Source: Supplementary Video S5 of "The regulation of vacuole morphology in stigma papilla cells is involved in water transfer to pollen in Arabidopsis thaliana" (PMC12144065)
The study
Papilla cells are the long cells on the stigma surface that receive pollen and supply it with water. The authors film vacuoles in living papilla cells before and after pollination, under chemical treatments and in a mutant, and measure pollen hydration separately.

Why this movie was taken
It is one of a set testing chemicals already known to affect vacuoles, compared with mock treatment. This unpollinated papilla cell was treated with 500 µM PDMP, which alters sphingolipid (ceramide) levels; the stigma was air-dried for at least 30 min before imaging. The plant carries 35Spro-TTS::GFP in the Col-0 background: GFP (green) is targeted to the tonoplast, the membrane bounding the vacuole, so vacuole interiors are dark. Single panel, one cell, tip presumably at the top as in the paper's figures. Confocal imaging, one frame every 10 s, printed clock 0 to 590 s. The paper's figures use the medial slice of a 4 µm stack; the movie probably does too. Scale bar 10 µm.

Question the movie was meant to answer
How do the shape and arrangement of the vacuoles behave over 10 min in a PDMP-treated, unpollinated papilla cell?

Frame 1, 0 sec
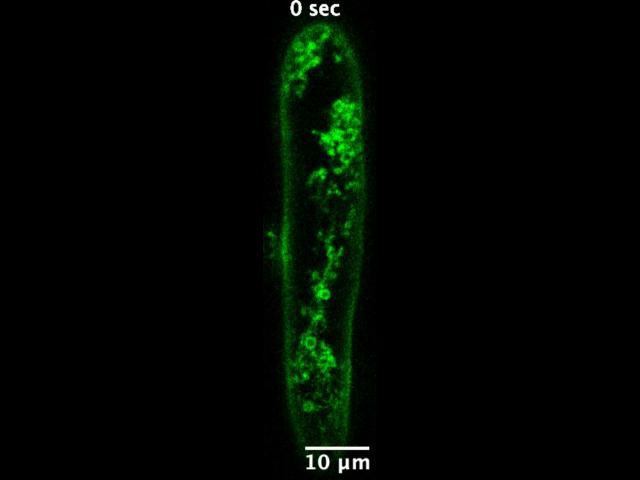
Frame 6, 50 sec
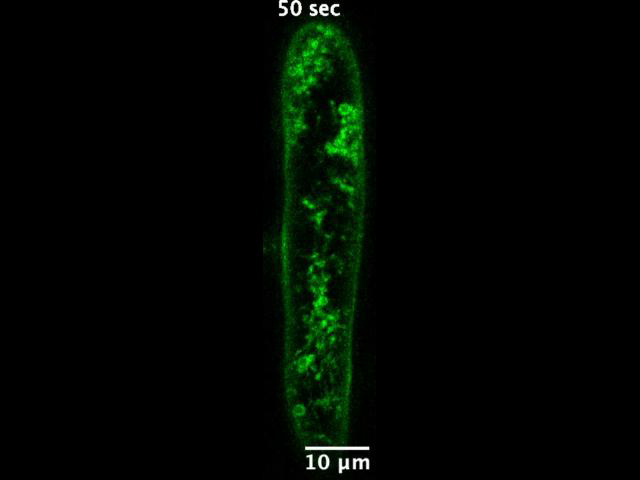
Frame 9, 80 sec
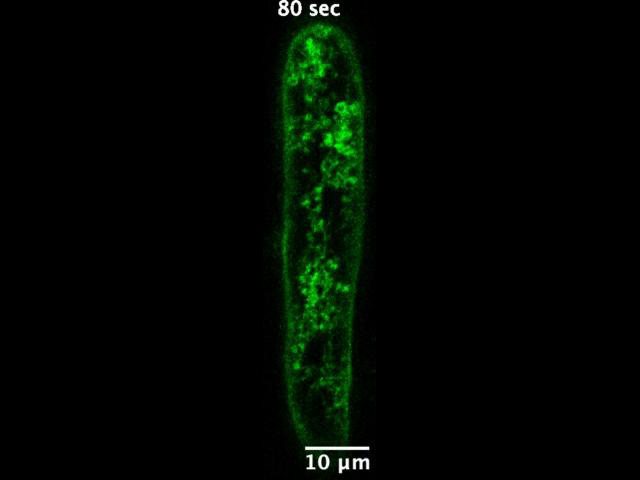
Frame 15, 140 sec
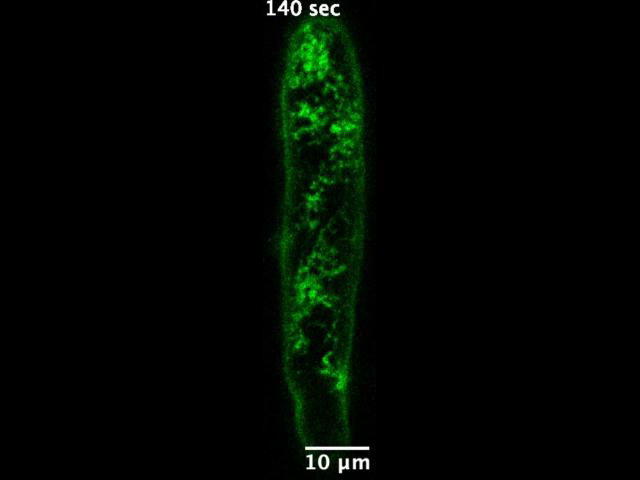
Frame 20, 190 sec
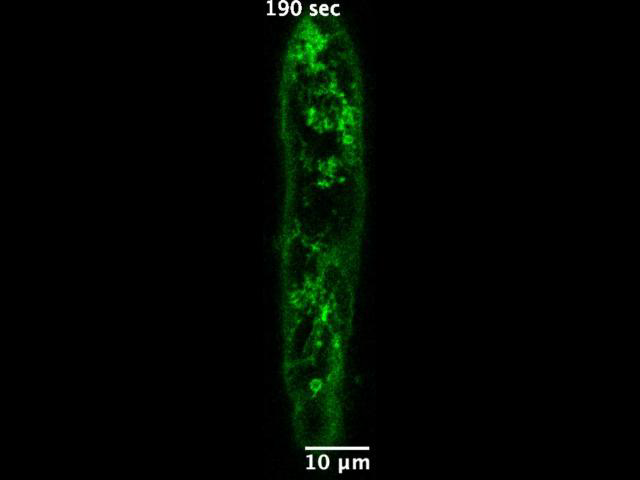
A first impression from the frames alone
A fixed patch on one flank recurs all movie and becomes the attachment site of the late mid-cell bridges. Seen: fuzzy marker signal bulges slightly beyond the cell outline at this level from 0 s, reappears at about the same place around 290-340, 430-480 and 520-590 s, and is faint in between. The taut bridge at 530 s, the curved arm at 540-550 s, the fan at 560 s and the looped fold at 590 s all meet the flank at or close to it; the straight strand at 580 s meets it a few µm farther toward the base. My notes treated the anchors as brief and independent. Known from other plant cells: cytoplasm and actin can gather at mechanically or chemically stimulated cortical sites. Inference: this could be a stable cortical anchor, a contact with a neighbouring papilla, or a small lateral outpocket. Tonoplast would then detach from and re-attach to one preferred place rather than to random flank positions. Signal from a neighbouring cell at the same level could coincide by chance.

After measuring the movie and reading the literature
A fixed side spot, not a proven anchor
A small glowing spot stays at one place on the side of one stigma cell for all ten minutes, but it probably lies outside the moving vacuole membrane, and membrane bridges meet an unmarked place on the same side just as often, so it is not shown to anchor them.

The test this claim most needed came out against it. If a fixed spot on the flank of this PDMP-treated stigma papilla were a preferred anchor, tonoplast bridges should meet the flank there more than elsewhere. With one detector applied alike to every movie, crossings occur at the spot in 7 of 40 frames (four episodes) and at an unmarked level 7 µm further toward the base in 7 of 40 (four episodes). Over the last ten frames the spot has two episodes, the unmarked level three. Untreated, mock and E-64d cells without such a spot have flank levels just as busy (7-18 of 40 frames on all six flanks). An earlier version with a different baseline gave a single-site enrichment, P = 0.0015-0.011, but any-window P was 0.11-0.39, it weakened with depth and threshold, and the site had been chosen after seeing the bridges.

The spot itself is real in this one cell. It is about 35 µm from the tip, brighter than twice the neighbouring flank in 60 of 60 frames, and almost stationary. It dims at 70-100 s but never disappears.

What is it? During the first 80 s granular signal extends at least 3 µm outside the outline, to the crop edge, and fades. The adjoining cortex fades with it (r = 0.94, frames 1-20). Later a nub remains. A membrane line about 1.3 µm further in can be separated from it in 12 of 35 frames; in 23 it cannot, and brightness between nub and inner fold never falls to background. The nub's brightness does not follow the membrane just inside it. I think it most likely a neighbouring papilla's contact or its residue, about 60%; Supplementary Fig. S2 shows labelled neighbours beside papillae in other samples. That identity is inferred. A small outpocket of this cell remains possible; a wall or plasma-membrane dye and the full stack would decide.

No attached nub was found in four other movies, so the link could not be tested again. Mechanism (actin, touch) is untested. The source paper shows this very cell in Fig. 2d without marking the spot, and its Fig. S1b shows actin along tonoplast borders reaching a flank, so attachment to a flank is not new. Touch experiments in cotyledon cells gather cytoplasm under a needle within minutes (PMC2435237), but no touch is measured here.

Verdict: a fixed spot, probably external; no evidence that bridges prefer it.

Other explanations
(1) Preferred cortical anchor, about 10% (lowered from 20% after). FOR: single-site block-shift P = 0.0015-0.011 in a check at c = 9, low/middle threshold. AGAINST: P for any window 0.11-0.39; at c = 12 single-site P 0.015-0.068; at the high threshold about 0.08-0.17 (1-2 crossings); row 287 equals or beats it and unpatched cells have equally busy levels; site chosen after seeing the bridges.
(2) Lateral outpocket or wall bump of this cell, about 23%. FOR: fixed, persistent bulge; inner line bends toward it; no dark gap to background. AGAINST: early signal far outside, local trough in several frames (clear in frame 59: 54 against 93 and 144). Needs wall/plasma-membrane dye and full z-stack.
(3) Debris or autofluorescence, about 7%. A detached speck exists in S1 and a faint one on the opposite flank here (frames 16-26); at most 1 crossing was detected at that level in any setting, a rough control because the cell narrows.
(4) Drift, display or compression artefact: not a likely cause of the patch, given the stable outline and strictly local signal.

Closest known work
Nearest: PMC12144065 (opened): same cell, with actin accumulating at vacuole borders that reach the flank; differs in describing no fixed site. PMC2435237 (opened, passages): touching a cotyledon epidermal cell gathers actin, ER and peroxisomes beneath the needle in 3-5 min and disperses after removal; similar contact-site idea, but touch is not measured here and bridges come after the external signal faded. PMC4411111 (opened, passages): transvacuolar strands are transient, mobile and actomyosin-dependent; ordinary background for the bridges. PMC7284614, PMC5853952 (abstracts only): Hechtian strands from membrane to wall in plasmolysed cells; different membrane. Left as new: only an unexplained fixed spot in one cell, no anchoring.

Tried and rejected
Contact counts in checks are void: scikit-image's Hessian element order was swapped, so they measured ridges parallel to the flank and missed the frame 54 bridge (positive control). A check's detector passes a synthetic bar test and finds the frame 42, 54, 58 and 59 bridges. Counts depend on baseline: a check and a check place crossings in somewhat different frames, because the a check baseline follows the bulge; the middle threshold keeps only frames 54 and 60 at the patch there. The 5-frame block shift still overstates independence. Rejected: disappearance and recurrence of the patch; nub brightness linked to internal folds (no correlation); live moving neighbour vesicles (some puncta stay put). Not runnable here: full z-stack, wall or plasma-membrane dye, actin channel, touch test, second cell with a patch.

